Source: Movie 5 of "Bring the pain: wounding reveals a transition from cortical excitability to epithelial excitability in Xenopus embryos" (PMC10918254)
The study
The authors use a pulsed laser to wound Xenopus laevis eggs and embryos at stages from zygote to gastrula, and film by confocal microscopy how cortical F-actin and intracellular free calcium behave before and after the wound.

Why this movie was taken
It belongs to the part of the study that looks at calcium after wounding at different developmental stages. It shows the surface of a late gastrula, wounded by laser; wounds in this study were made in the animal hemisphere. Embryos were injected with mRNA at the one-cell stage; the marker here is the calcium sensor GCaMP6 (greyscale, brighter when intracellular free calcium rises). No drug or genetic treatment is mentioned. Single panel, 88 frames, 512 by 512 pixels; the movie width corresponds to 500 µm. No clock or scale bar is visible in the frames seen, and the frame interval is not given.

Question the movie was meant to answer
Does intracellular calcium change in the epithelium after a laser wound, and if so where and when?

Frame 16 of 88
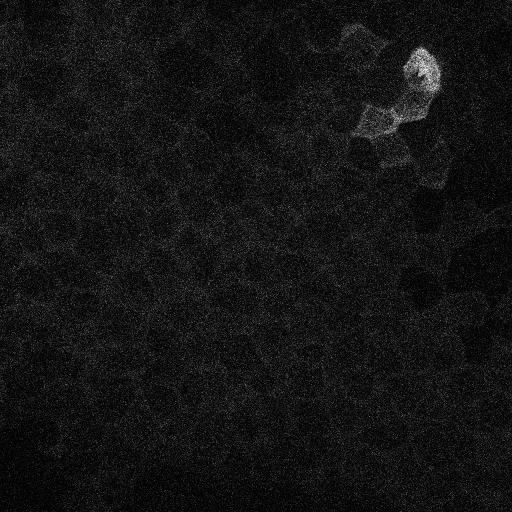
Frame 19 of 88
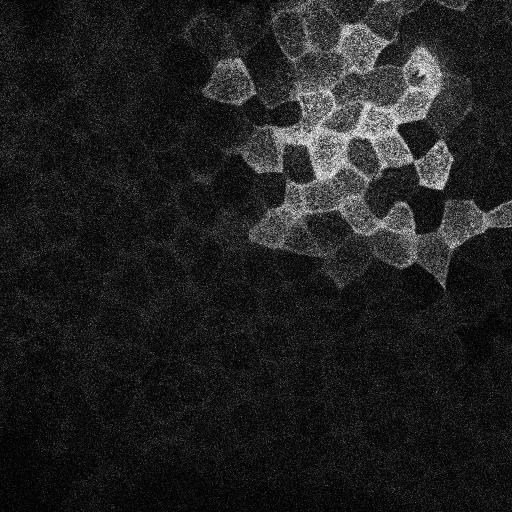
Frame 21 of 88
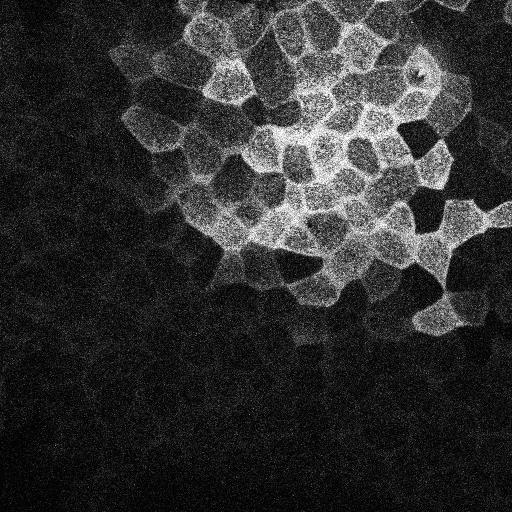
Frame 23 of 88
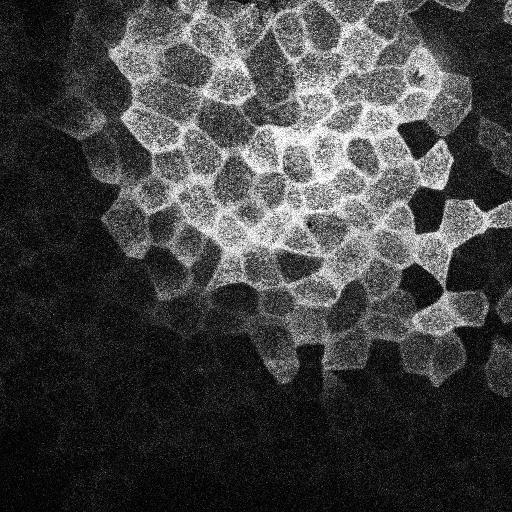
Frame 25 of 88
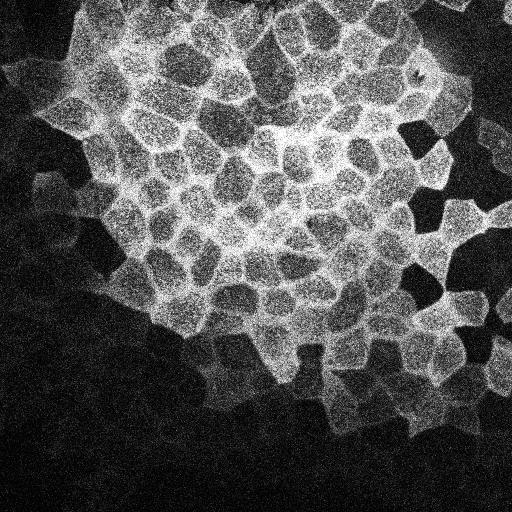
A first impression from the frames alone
The calcium signal seems strongly delayed across the sensor-poor domain. Seen: this island cell first glows around frame 23 and is clear by frame 25. In the labelled sheet, cells at about 100 µm respond by frame 16, and flank-edge islands at about 150 µm respond by frame 18. The neighbour touching the damaged cell on this flank also lights late and faintly (frames 19-20). Inference: the signal is slow or indirect through the sensor-poor cells, so these cells may differ in excitability or coupling and not only in brightness. GCaMP expression itself might change excitability, or the signal may go around the domain. A free extracellular messenger should have reached this cell early. Low sensor in this one cell could delay detection, so the claim rests on few cells.

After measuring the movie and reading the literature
Calcium wave crosses sensor-poor patch on time
After a laser wound in a frog embryo, a patch of barely labelled cells brightens on time with the calcium wave, while a small labelled island inside that patch switches on about 15 seconds later than the barely labelled cells around it.

Cause is untested: there is no even dye, depth series, blocker or second mosaic movie.

A laser wound in a late Xenopus gastrula sends a calcium wave through the epithelium. To the right of the wounded cell lies a patch with very little sensor, holding a small labelled island of about two cells. The first reader saw the island light late and proposed that the signal crosses the sensor-poor cells slowly or indirectly.

The lateness is real. The island is visible before wounding and begins to rise at frames 19-20, somewhat before the reader's frame 23. Normalised to its early plateau it reaches 25% at frames 19.4 and 19.75. Of 18 labelled regions at 75-130 µm, 15 precede both island cells at 25%, 17 at 50%, and all 18 by the reader's own measure, time to half of late maximum.

The proposed reason does not hold. The sensor-poor patch, though dim, reports calcium, and 13 of 13 regions in it rise before the island; the 6 at 75-130 µm reach 25% at 16.0-17.4. In frames 17-18 the island is darker than its surroundings, reversing the earlier contrast. Outside its edge the signal has risen by 9-10.5 counts, in its interior by 1-2. Blur would have fallen on the island too. Deeper labelled cells seen through the surface are not excluded, but the glow follows surface outlines. Either way the signal was around, or beneath, the island about three frames (roughly 15 s) before it answered.

Is this flank special? Partly open. At least one cell within the labelled sheet is as late at 25% (19.6-19.8), and two cells touching or near the wounded cell on the labelled side are later than the flank neighbour (19.1-19.3 against 18.5). But the other late cell, at top right, also lies beyond the sensor-poor patch, so poor transfer at the border remains possible. Sensor level has no simple relation: dimmer sheet cells are slightly later (rho -0.29), yet the dimmest patch is earliest. I infer local variation between cells at even odds.

I claim no faster conduction in the patch, since frame 14 shows a second bright spot inside it that may be stray light or a second hit. Early arrival removes the reader's argument against a free extracellular messenger; it does not show one, and gap junctions fit as well.

The paper does not analyse this, and Fig. 5C appears to crop the island out. Supplementary Fig. 2 shows dark cells behind a front in another embryo, some seemingly filled later (by eye). Movies 4 and 6 cannot test it. Variation between cells in wound calcium responses is known in urothelial cultures (PMC4387530). What is left as new is modest: one movie, one island.

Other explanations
1. Slow or indirect signal across sensor-poor cells (first reader). For: island late; (508,10) late too. Against: 13 of 13 sensor-poor regions earlier. About 7%. A weaker form, poor transfer from sensor-poor into labelled cells at the border, is not excluded: about 15%.
2. Blur or haze from bright cells. For: a halo near the wounded cell grows later. Against: haze would add to the island too; its interior gained 1-2 counts against 9-10.5 outside. About 8%.
3. Deeper labelled cells seen through sensor-poor surface cells. For: gastrula ectoderm is multilayered (established). Against: early glow follows surface outlines, and one dark cell at (497,40) lags at frame 18. Needs a depth series, which does not exist here. About 15%.
4. Sensor buffering or expression changes timing. For: the sensor-poor area is earliest. Against: in the sheet dimmer cells are slightly later (rho -0.29, n=99, p=0.004), and the island is dimmer than most of the sheet. About 15%.
5. Low sensor hides onset. Against: still dimmer regions are detected earlier with the same normalisation. About 5%.
6. A second source: frame 14 has a bright spot at about (465,75) inside the sensor-poor area, perhaps stray laser light or a second hit. If a hit, early sensor-poor times are partly explained and speed comparisons there fail; I claim none.

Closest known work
Nearest opened: PMC4387530 (passages opened), scratch-wounded urothelial monolayers. Same: strong cell-to-cell variation in calcium transients and no obvious link of peak time to distance near the wound. Differs: dye, culture, no mosaic. New here: only that a sensor-poor patch in a Xenopus gastrula rises before a labelled island within it, in one movie.
PMC10918254 (source, opened): same wave; no onset by cell.
PMC3629559 (passages opened): Drosophila embryo wound, cells activated consecutively, spread reduced in innexin mutants; no late single cells in the passages read.
PMC12516192 (passages opened): extracellular ATP and P2Y2 in Xenopus contraction; no mosaic calcium onset in the passages read.
PMC5904127 and PMC6624746 (search abstracts only): GCaMP perturbs L-type channels; heterogeneity and delayed activation in beta cells.

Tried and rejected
Drift: at most 0.4 px through frame 51. Saturation: up to 2% of pixels in sampled frames; negligible at onset. Repeated frames: none around onset. Normalising to the late maximum: a halo near the wound inflates times there, so the frame 24-27 plateau was preferred; the late-maximum result is reported because it makes the island look later. Automatic segmentation merged island and sensor-poor cells, so hand-placed regions were used; the n=99 brightness correlation rests on that imperfect segmentation. I dropped my first statement that the island merely sits within the labelled range: 15 to 18 of 18 matched regions precede it.

